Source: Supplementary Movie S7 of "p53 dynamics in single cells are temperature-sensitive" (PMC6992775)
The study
The authors use live-cell fluorescence microscopy and automated tracking of single cells to ask whether the p53 response to DNA damage from X-rays depends on temperature, between 33 °C and 41 °C.

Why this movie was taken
It is one of a set of movies of untreated and irradiated cells at each temperature. From its place in the text, this one is at 39 °C; the cells, A549 human lung carcinoma cells, were kept at that temperature for 14 h beforehand. The file does not say whether these cells are untreated or received 10 Gy X-rays; Movies S7 and S8 are cited together for 39 °C. Green is taken to be p53 fused to the yellow fluorescent protein mVenus, measured by the authors in the nucleus. The cells also carry a nuclear marker, H2B-mCerulean, which is not apparent in the two frames examined. Single panel, 20× objective, one image every 15 min; 97 frames cover about 24 h. No clock or scale bar is visible in those frames.

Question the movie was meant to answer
Does the level of p53 in individual cells kept at 39 °C change over a day, and if so how, and how alike are the cells?

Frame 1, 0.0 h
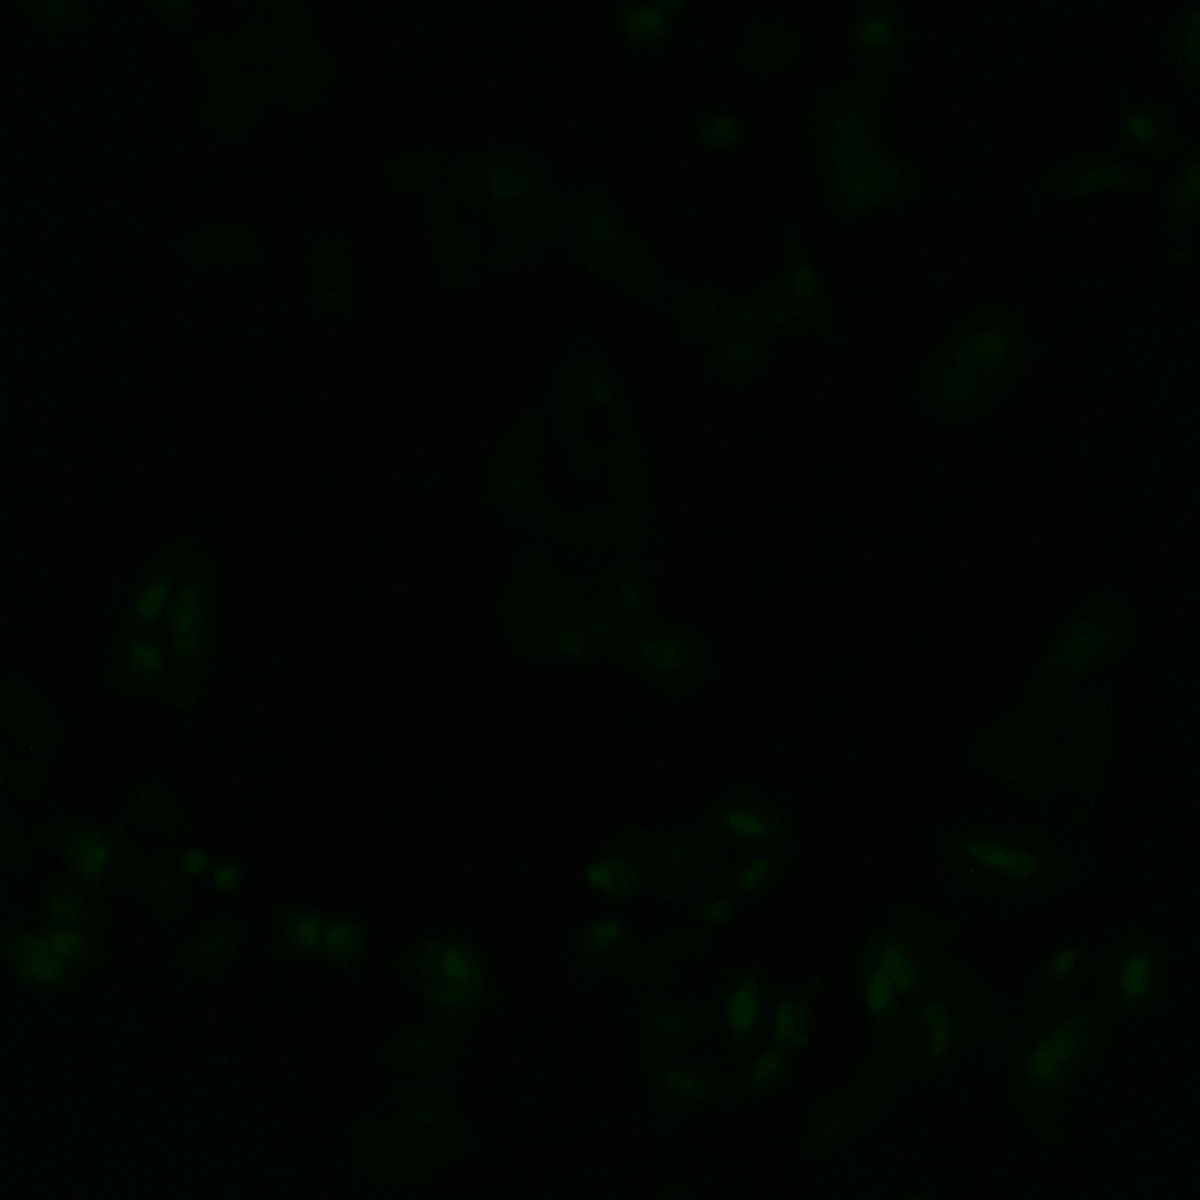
These A549 lung carcinoma cells carry wild-type p53, a transcription factor whose level is set mainly by how fast it is destroyed. In unstressed cells p53 is made continuously, but MDM2, an E3 ligase that p53 itself switches on, tags it for the proteasome. After DNA breaks, ATM and its partner kinases weaken that grip, so p53 builds up in the nucleus, drives genes such as p21 and MDM2, and is pulled down again. In other work on human cells at 37 °C, this delayed negative feedback gives pulses roughly every 5 to 6 h. Each step is enzymatic, so the experiment asks whether the cycle holds at 39 °C, after 14 h of acclimation.

At the start, p53-mVenus is low: the brightest nuclei stand only modestly above background, as expected when turnover outpaces accumulation. Cells already differ. Clustered cells hold compact oval nuclei with clear p53 signal, whereas large, spread cells elsewhere show only faint, grainy fluorescence over the cell body, probably partly autofluorescence. The differences could reflect spontaneous damage during replication, cell-cycle stage or unequal reporter expression. One frame cannot separate these, nor tell whether the cells were irradiated; low p53 fits untreated cells or the first minutes after X-rays.

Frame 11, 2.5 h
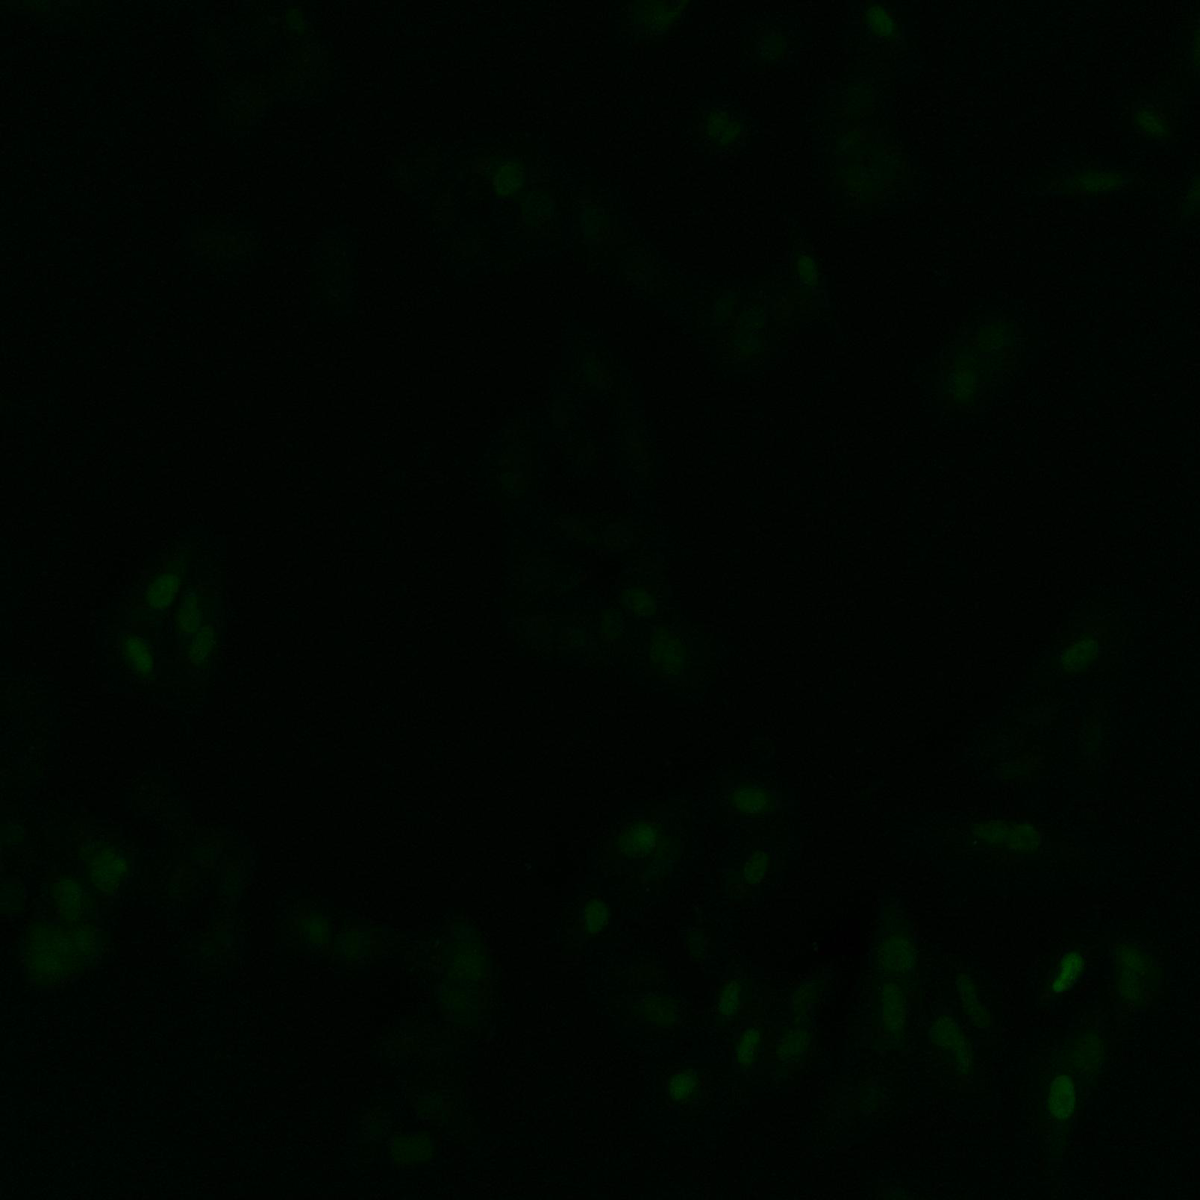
P53 builds up in only some cells, while others go on dividing. In the crowded group, one nucleus climbs steeply between about 0.8 and 1.8 h and by 2.2 h holds about three and a half times its starting p53-mVenus. A nearby nucleus and a solitary one outside the group also peak near 2 h, while a fourth, in the crowd, has already risen and fallen back by 2.2 h. Many spread cells stay faint. These cells probably slowed MDM2-driven degradation after replication-associated damage, and the quick fall in one fits MDM2 feedback. In other work, unstressed cycling cells show such spontaneous, unsynchronised p53 pulses (PMC3218058).

A neighbouring cell rounds up by 0.5 h, its signal filling the whole cell as expected once the nuclear envelope breaks down, and by 1.2 h two smaller nuclei replace it. Another rounds by 1.0 h and has two daughters by 1.5 h. Rounding thickens the cell, so that brief brightness need not mean more p53. Likewise, the small compact pair at the start has flattened and dimmed, so those cells had probably just divided.

Strong irradiation usually raises p53 broadly within hours and blocks mitotic entry, so the patchy rise and continuing division favour untreated cells, without proving it.

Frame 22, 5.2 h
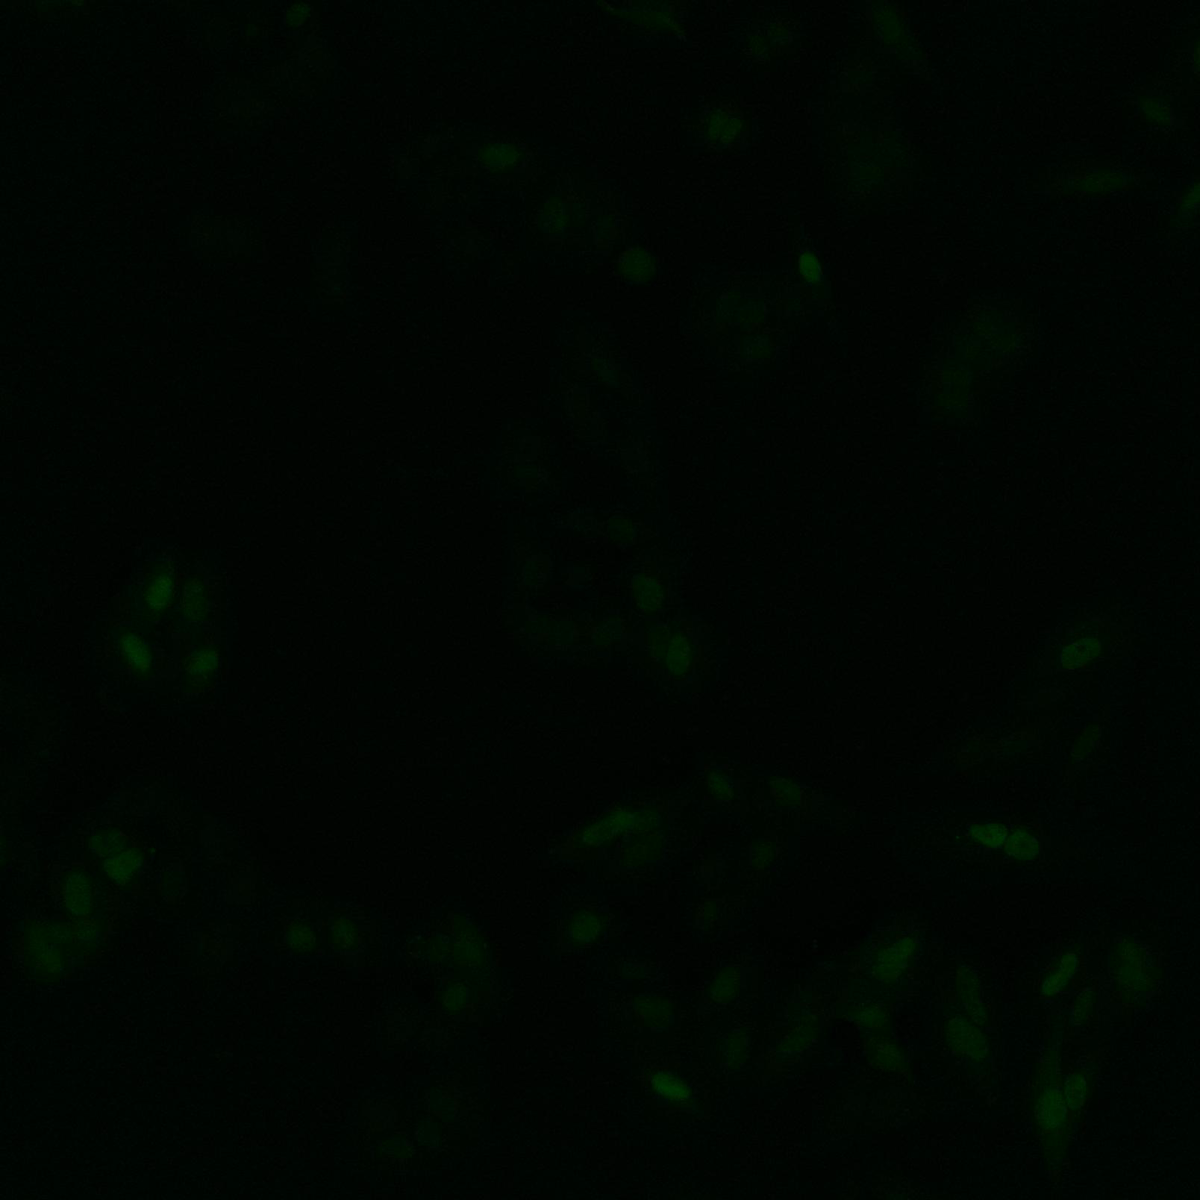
The population is proliferating actively, while p53 rises and falls out of step in single nuclei. In the crowded group, one cell rounds at 3.0 h and shows two daughter nuclei by 3.5 h; a neighbour is round by 3.2 h and has split by 4.0 h. Three more nearby cells round between 3.2 and 4.2 h, at least two giving paired nuclei by 4.8 h. The daughters look dimmer than their mothers, mostly because spreading thins the cells. Continued mitotic entry this late weighs further against 10 Gy, since the G2 checkpoint would normally hold cells back.

The brightest early nucleus has lost more than half its p53-mVenus by 3.5 h, so its rise was a pulse, as if MDM2 had regained control. The solitary nucleus likewise falls to a low at 3.5 to 4 h, then climbs again by 5.2 h, and a nucleus near the top of the crowd pulses between 2 and 4 h. These pulses look self-limited, as delayed MDM2 feedback would make them. By contrast, a narrow nucleus at the end of the upper spread group roughly triples from 1.8 to 4.8 h and stays high. Two adjoining nuclei, dim at first, brighten together from about 3 h, probably sisters or one binucleate cell sharing a similar p53 state.

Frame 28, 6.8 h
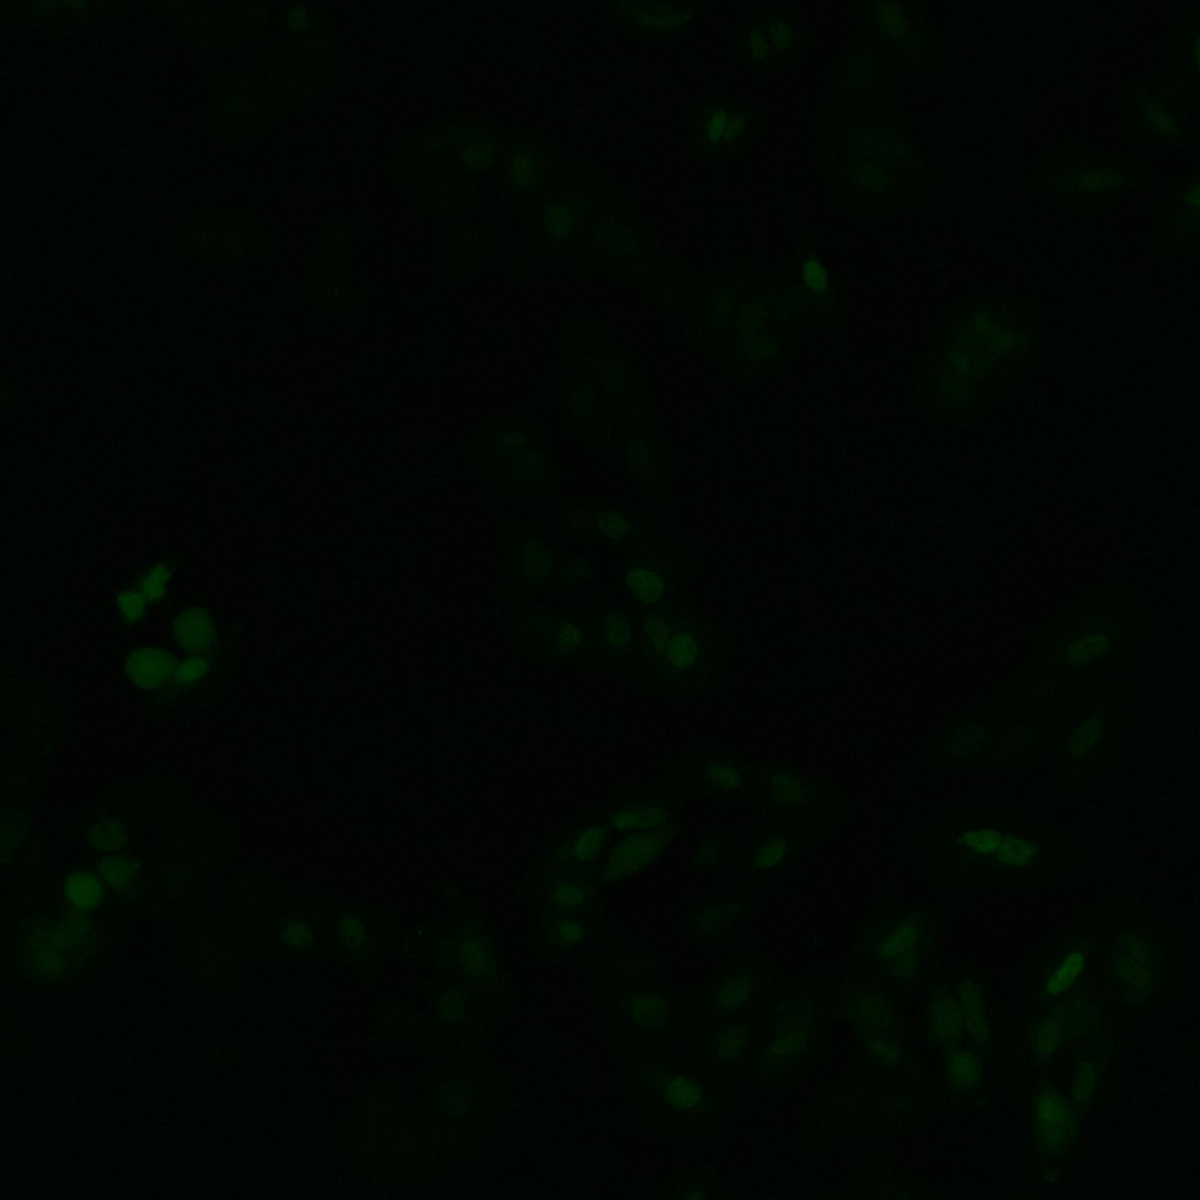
The cells keep dividing without any shared rise in p53, even where p53 was recently high. The four-cell island shows the division best: all four hold nuclear p53-mVenus until 6.0 h, then one rounds by about 6.2 h and gives two daughters by 6.8 h, when two neighbours are still rounded and the fourth keeps a compact nucleus. These cells are probably a recent clone still nearly in step, since close relatives often share cycle timing and the other mitoses are scattered.

In the crowded group, one cell swells at 5.5 h, stays round through 6.0 h and has split by 6.2 h; another rounds at 6.2 h and has split by 6.8 h. A third, near the edge, whose nucleus peaked in p53 at 2 h and then declined, rounds by 5.8 h and splits at 6.2 h, so its p53 rise did not impose a lasting arrest. A spread cell elsewhere rounds at 6.0 h and shows two nuclei by 6.2 h.

p53 remains individual. The elongated nucleus that pulsed at about 2 h rises again from 5.5 h and nears a second peak. The solitary nucleus peaks a second time at 5.5 to 6 h and then fades, and the crowd-top nucleus peaks again at 6.5 h. Repeated pulses in single nuclei suggest that the p53-MDM2 feedback oscillates here, each cell in its own phase. The many mitoses nearly 7 h in make recent 10 Gy exposure still less likely.

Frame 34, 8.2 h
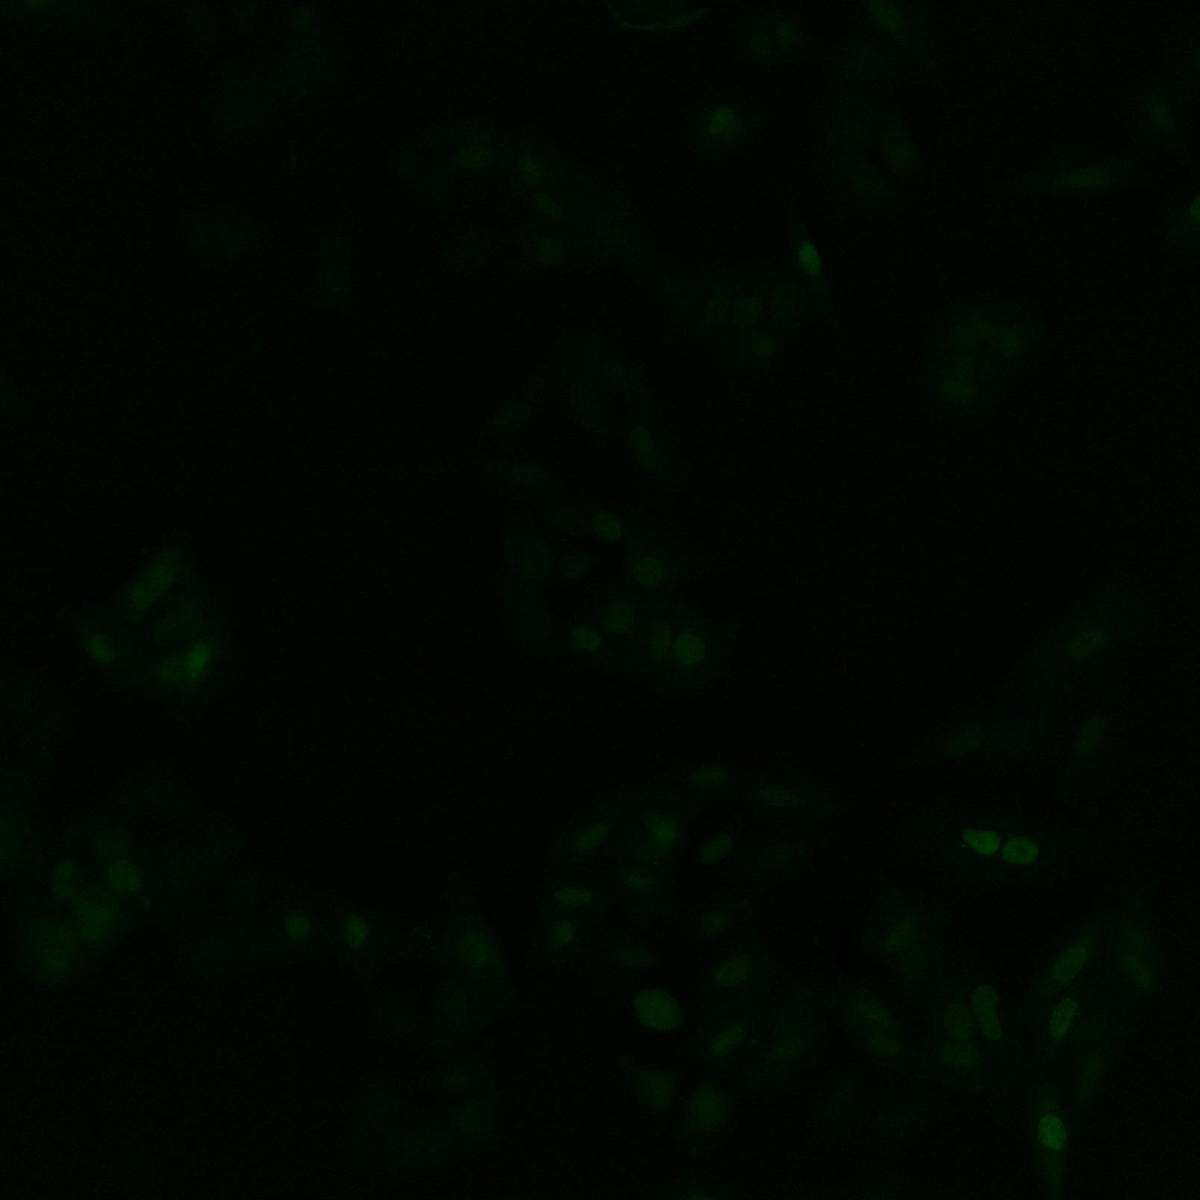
Division continues across the population while p53 stays under separate control in each cell. In the island, the two rounded cells have divided by 7.0 h, and the progeny spread and dim from 7.2 h, supporting the idea of a clone nearly in step. In the crowded group, the swollen cell has split by 7.2 h. Elsewhere, a cell stays round from 7.0 to 7.5 h and shows two daughters by 7.8 h; another below the crowded group rounds by 7.8 h and splits by 8.0 h, as its neighbour rounds. These short mitoses suggest that spindle assembly and chromosome segregation work well in these cells at 39 °C.

The elongated nucleus completes a second p53 pulse: it peaks at about 7.2 h, five hours after its first, then loses nearly half its signal by 8.2 h as it broadens. MDM2 feedback could explain the fall, and the broadening may mean that the cell is preparing to divide. The solitary nucleus reaches a second low near 7.8 h. Near the edge of the crowd, both daughters of the 6.2 h division regain nuclear p53 within one to two hours, one strongly, perhaps because damage or p53 activity passed through mitosis. The adjoining pair now shows stronger nuclear p53-mVenus, with dark patches that are probably nucleoli, from which p53 is largely excluded.

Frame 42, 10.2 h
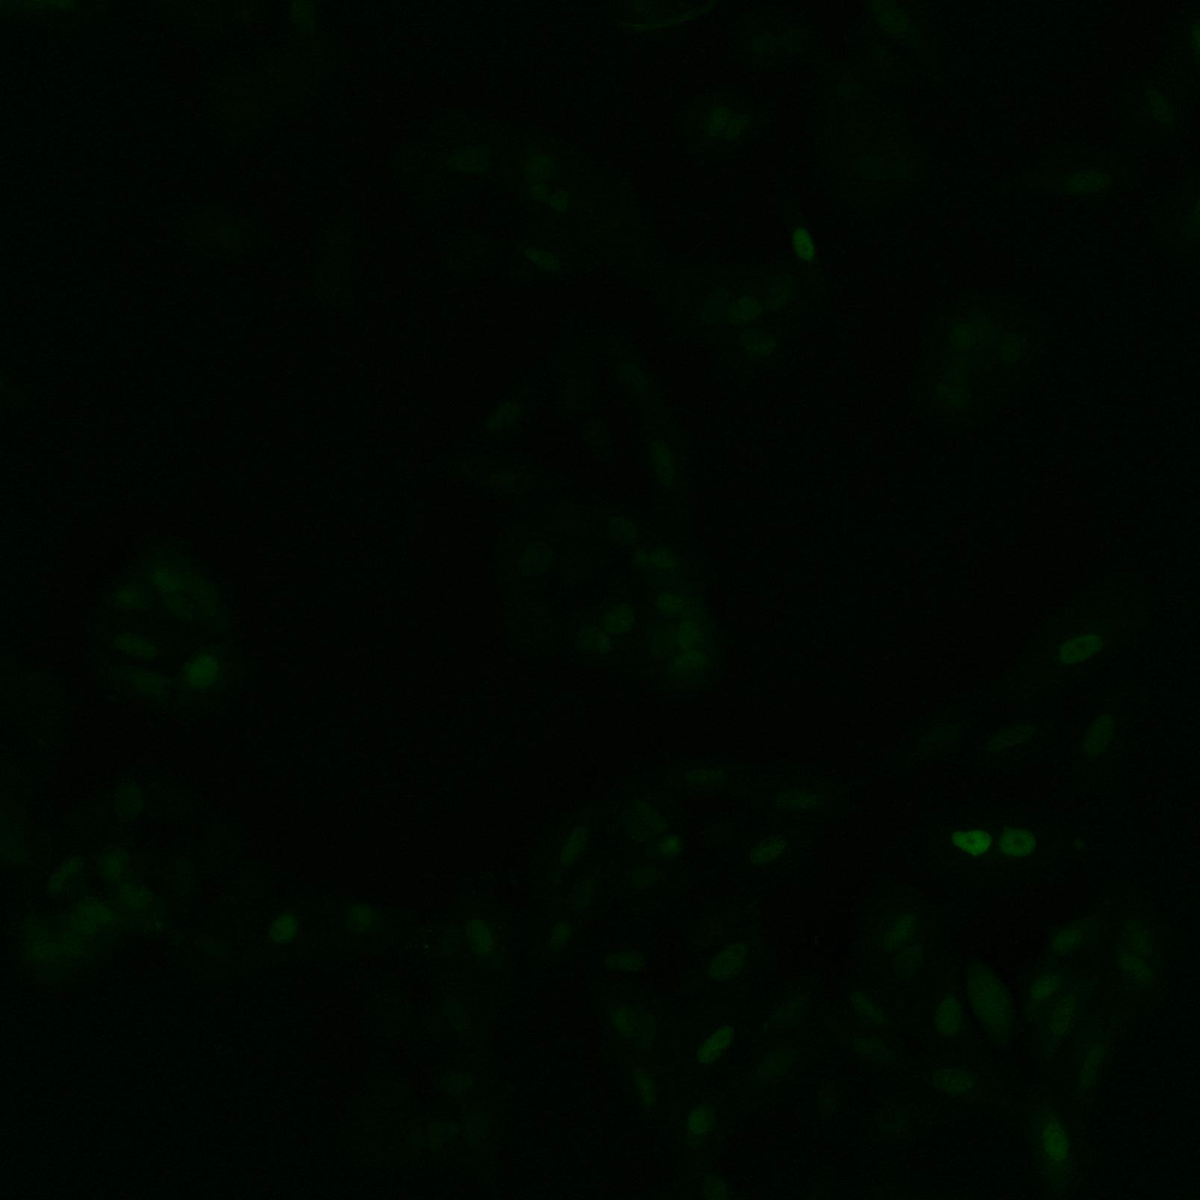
Cells still pass quickly through mitosis at 39 °C, while p53 pulses in some nuclei and builds steadily in others. In the central cluster, one cell rounds by 8.5 h and its neighbour by 8.8 h, and both have split by 9.2 h. In the lower crowd, the elongated cell that had pulsed p53 twice swells and rounds by 8.8 h and divides by 9.2 h, so its fading and broadening led into mitosis rather than arrest. Another there is enlarged and evenly filled at 10.2 h, probably because its nuclear envelope has broken down and p53-mVenus has mixed through the cytoplasm. The island now holds at least six dimmer, separate nuclei, fitting a clone whose daughters have spread.

The solitary nucleus above the adjoining pair reaches a third p53 peak at about 9.8 h, after peaks near 2.2 and 5.8 h. This interval of nearly 4 h marks it as a repeated pulser; it is shorter than the roughly 5.5 h usually reported for mammalian cells (PMC11965341), though cell line could explain that as well as heat. The crowd-top nucleus peaks again near 10.2 h. The stronger edge daughter peaks at 8.8 h and then falls. The adjoining pair has kept strong nuclear p53 for about 6 h without dividing, longer than a typical pulse, which suggests sustained damage signalling or weakened MDM2 control, perhaps with arrest.

